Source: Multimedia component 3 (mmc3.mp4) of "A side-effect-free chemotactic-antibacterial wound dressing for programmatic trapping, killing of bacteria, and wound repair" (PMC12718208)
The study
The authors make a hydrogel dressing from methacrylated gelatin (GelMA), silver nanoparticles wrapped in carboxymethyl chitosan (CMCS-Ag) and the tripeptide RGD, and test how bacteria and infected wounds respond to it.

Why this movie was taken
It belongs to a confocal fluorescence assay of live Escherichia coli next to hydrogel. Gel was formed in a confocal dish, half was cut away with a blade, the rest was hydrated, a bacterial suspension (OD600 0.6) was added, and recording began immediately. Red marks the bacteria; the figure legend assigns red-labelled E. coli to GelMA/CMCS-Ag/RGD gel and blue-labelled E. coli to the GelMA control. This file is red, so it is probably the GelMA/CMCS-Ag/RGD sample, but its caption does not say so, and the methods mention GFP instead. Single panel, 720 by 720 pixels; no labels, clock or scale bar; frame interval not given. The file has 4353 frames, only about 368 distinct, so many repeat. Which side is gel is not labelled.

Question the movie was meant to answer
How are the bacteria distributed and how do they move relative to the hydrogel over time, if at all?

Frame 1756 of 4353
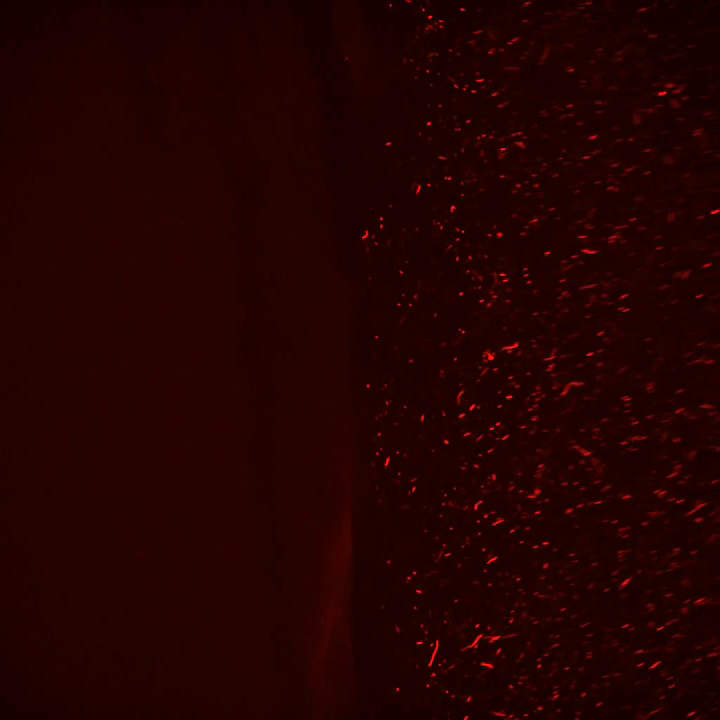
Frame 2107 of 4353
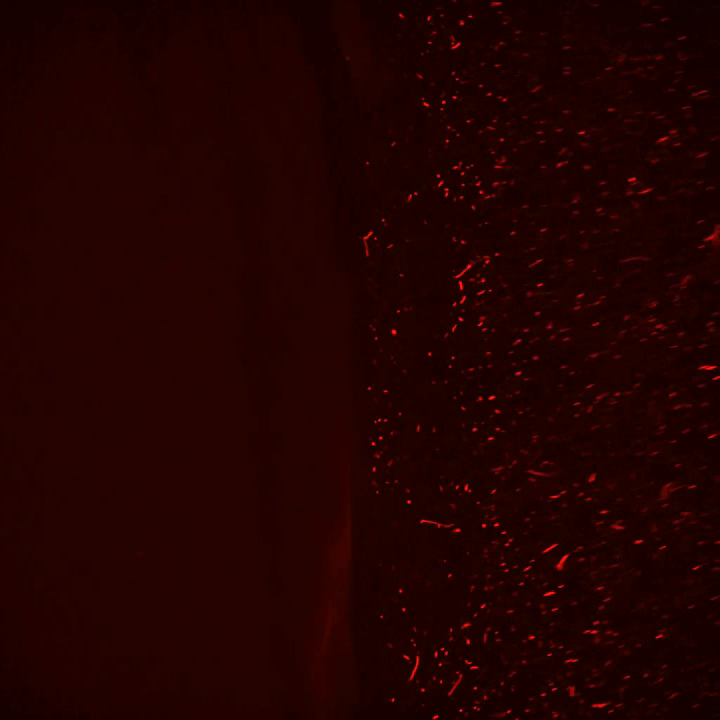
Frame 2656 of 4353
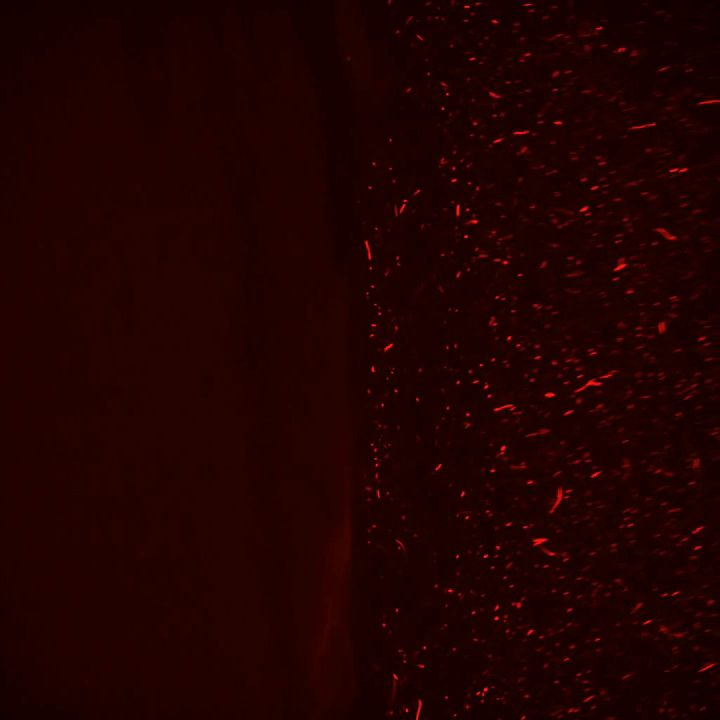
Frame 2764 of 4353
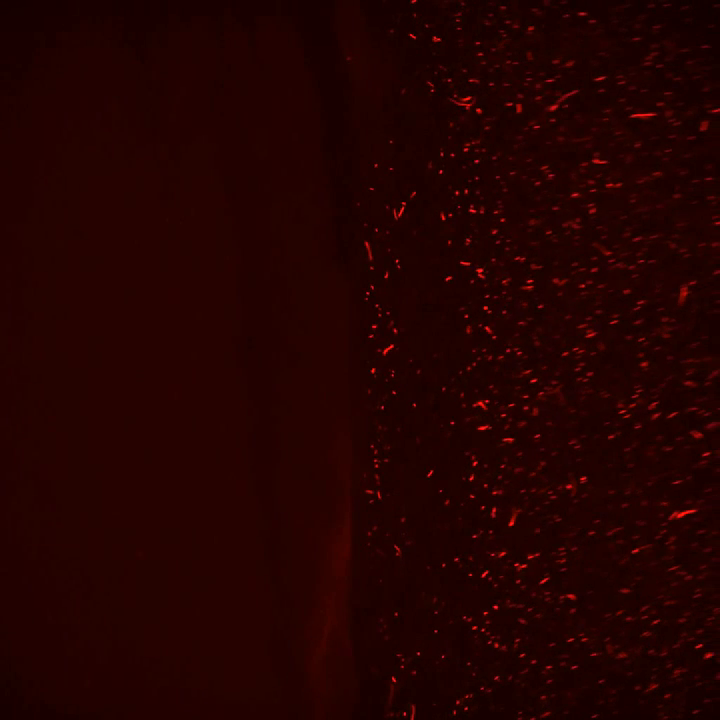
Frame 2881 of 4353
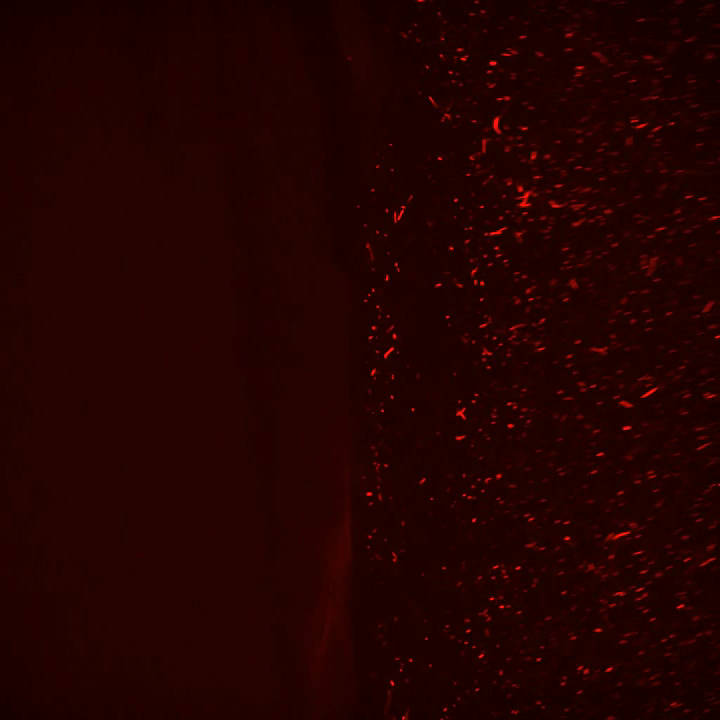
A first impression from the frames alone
Border file may occupy its own slow recirculating corner flow, separate from the incoming stream. Seen: a thin line of cells develops beside the gel from about the middle of the movie. A nearly cell-free zone lies between it and a suspension margin that stays almost stationary despite constant arrival. The notes record that file cells mostly brighten and fade in place with little gelward motion, while suspension cells brake and fade near their margin. Established: slow viscous flow in a corner between walls can break into separate eddies that exchange little fluid across a dividing surface. Inference: the incoming stream may turn away in depth at the margin while the file sits in a weak second eddy filled slowly from another depth. One mechanism would then explain the empty zone, the late filling and the lack of crowding, without attraction or repulsion. If so, a dressing edge could hold bacteria in a trapped layer by geometry alone.

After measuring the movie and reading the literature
Bacteria by the gel sit beyond converging flow
Bacteria carried toward a cut gel slow down and fade from view before reaching it, while a separate line of passively jittering cells beside the gel creeps slowly along the edge and, in the upper part of one movie only, slightly away from it; whether a trapping eddy causes this is untested.

The decisive test for a second eddy, flow at other depths, cannot be run on this single-plane movie. The tests that can be run support only part of the idea.

The pattern itself is real. Over 371 distinct images, the count 20-30 px from the gel rises from about one to about twenty cells while the band outside it empties. The deep gel barely moves.

Suspension cells travel gelward at about 6 px per image far out, brake to about 1 px at the margin and fade there throughout the movie. Such in-plane convergence implies that cells leave the plane, though depth was not measured.

The file behaves differently. After broken tracks are joined, 49 of 61 cells in its upper third shift outward and 2 gelward, in all three thirds of the movie. But the gel edge leans there by roughly 0.15-0.22. Removing a tilt of 0.2 leaves 36 outward and 11 gelward, with the mean halved but still above zero; at 0.3 it is indistinguishable from zero. At y300-500 the drift is barely positive (27 of 58 outward, 10 gelward), and below y500 it is nil (6 of 20 and 7). Motion along the edge never reverses.

File cells look neither swimming nor stuck: jitter grows as in Brownian motion, and 72% of 116 completed tracks start and end dim, as expected for cells passing through focus. The gap leaks: at least 15 tracks cross it, all in the lower part, and 5 of those then move outward.

The best account is passive flow: a stream that leaves the plane before the gel, beside a very slow layer along the edge. A single roll along a slanted cut face explains the outward component where the edge leans, and is now preferred to a second eddy. Settling along the flank and diffusiophoresis are weaker.

In the blue control, cells also approach, brake and thin out near the gel, so in this one comparison that part needs neither silver nor added RGD. No outward drift is seen there (18 of 51 outward, 15 gelward within 15 px), and no separate file; tracks are short, so this is modest evidence.

Fig. 3L-M, Scheme 1 and the graphical abstract present chemotaxis; in what I read none reports flow, file or gap. False taxis-like patterns by non-motile cells around plugs are known (PMC2857857), as are clear zones at gel surfaces (PMC7404113). What is left as new is the cell-by-cell description of two flow regimes at one cut gel edge, not a demonstrated trapping eddy.

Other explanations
Probabilities of 1 and the second eddy (0.2) are subdivisions of the passive-flow account.
1. One roll passing along a tilted or folded cut face (0.45). For: the outward drift is strongest where the edge leans, and it needs no second circulation. Against: nothing in one plane excludes or proves it.
2. Cells settling or sliding down a sloping gel flank (0.12). For: slow along-edge motion, focusing in place. Against: file drift shares the stream's along-edge sign; z unknown.
3. Diffusiophoretic repulsion (0.1). For: small outward drift and a widening gap. Against: the file densifies close to the gel, and outward drift is absent below y500. Gradients may still drive the flow.
4. Chemotaxis or adhesion (0.04). Against: jitter in the file is diffusive with no runs, cells are not fixed, drift is outward or nil, and blue cells also approach and brake. Frame interval and pixel size are unknown, so slow or tumbling motility is not strictly excluded.
5. Gel swelling, stage drift or tracking artefact (0.02). Against: a check, and the same tracker recovers the strong gelward stream.
6. Slow focus drift could contribute to the file's late appearance but not to opposite velocities; not excluded.

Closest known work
Nearest opened: PMC2857857 (passages), false accumulation or clearing around chemical plugs by non-motile and non-chemotactic mutants. Same: motility-independent patterns at a gel imitate taxis. Differs: hours-long plate assays, no flow tracking. Left as new here: per-cell evidence, in one movie, of a braking gelward stream beside a slow diffusive file.
PMC7404113 (passages): particle exclusion zones at gels and Nafion, diffusiophoresis, gravity convection at vertical surfaces. Same: clear zone at a hydrophilic surface. Differs: beads, no separate file reported in the passages read.
PMC9933534 (passages): diffusiophoresis and wall diffusio-osmosis in dead-end channels; cites convection driven by salt gradients. Same: possible driver. Differs: no bacteria or cut gel.
PMC9686125 (abstract only): colloids accumulate in grooves by diffusiophoresis. Differs: imposed salt streams.
PMC11234330 (abstract only): microvortex flow cell for biofilms. Differs: engineered pumped flow.
Viscous corner eddies are established theory from memory; no open paper on them was found.

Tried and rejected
Gel or stage drift as cause of the outward shift: rejected. Adhered cells: rejected by linear jitter growth. Repeated counting of broken tracks as the cause: rejected, the upper reversal survives merging. My earlier view that edge tilt was unimportant: withdrawn; it accounts for about half of the mean shift at tilt 0.2 and most at 0.3. Reversal along the whole file: rejected. A sealed gap: rejected. 'Cells cross, then turn outward' as a general pattern: narrowed to 5 of 15. Counter-drift in blue: not found. Blue PIV: unusable. Edge registration at y0-300 and the y250-450 bands: unstable, not used. Physical speeds: not computed, no scale or clock.

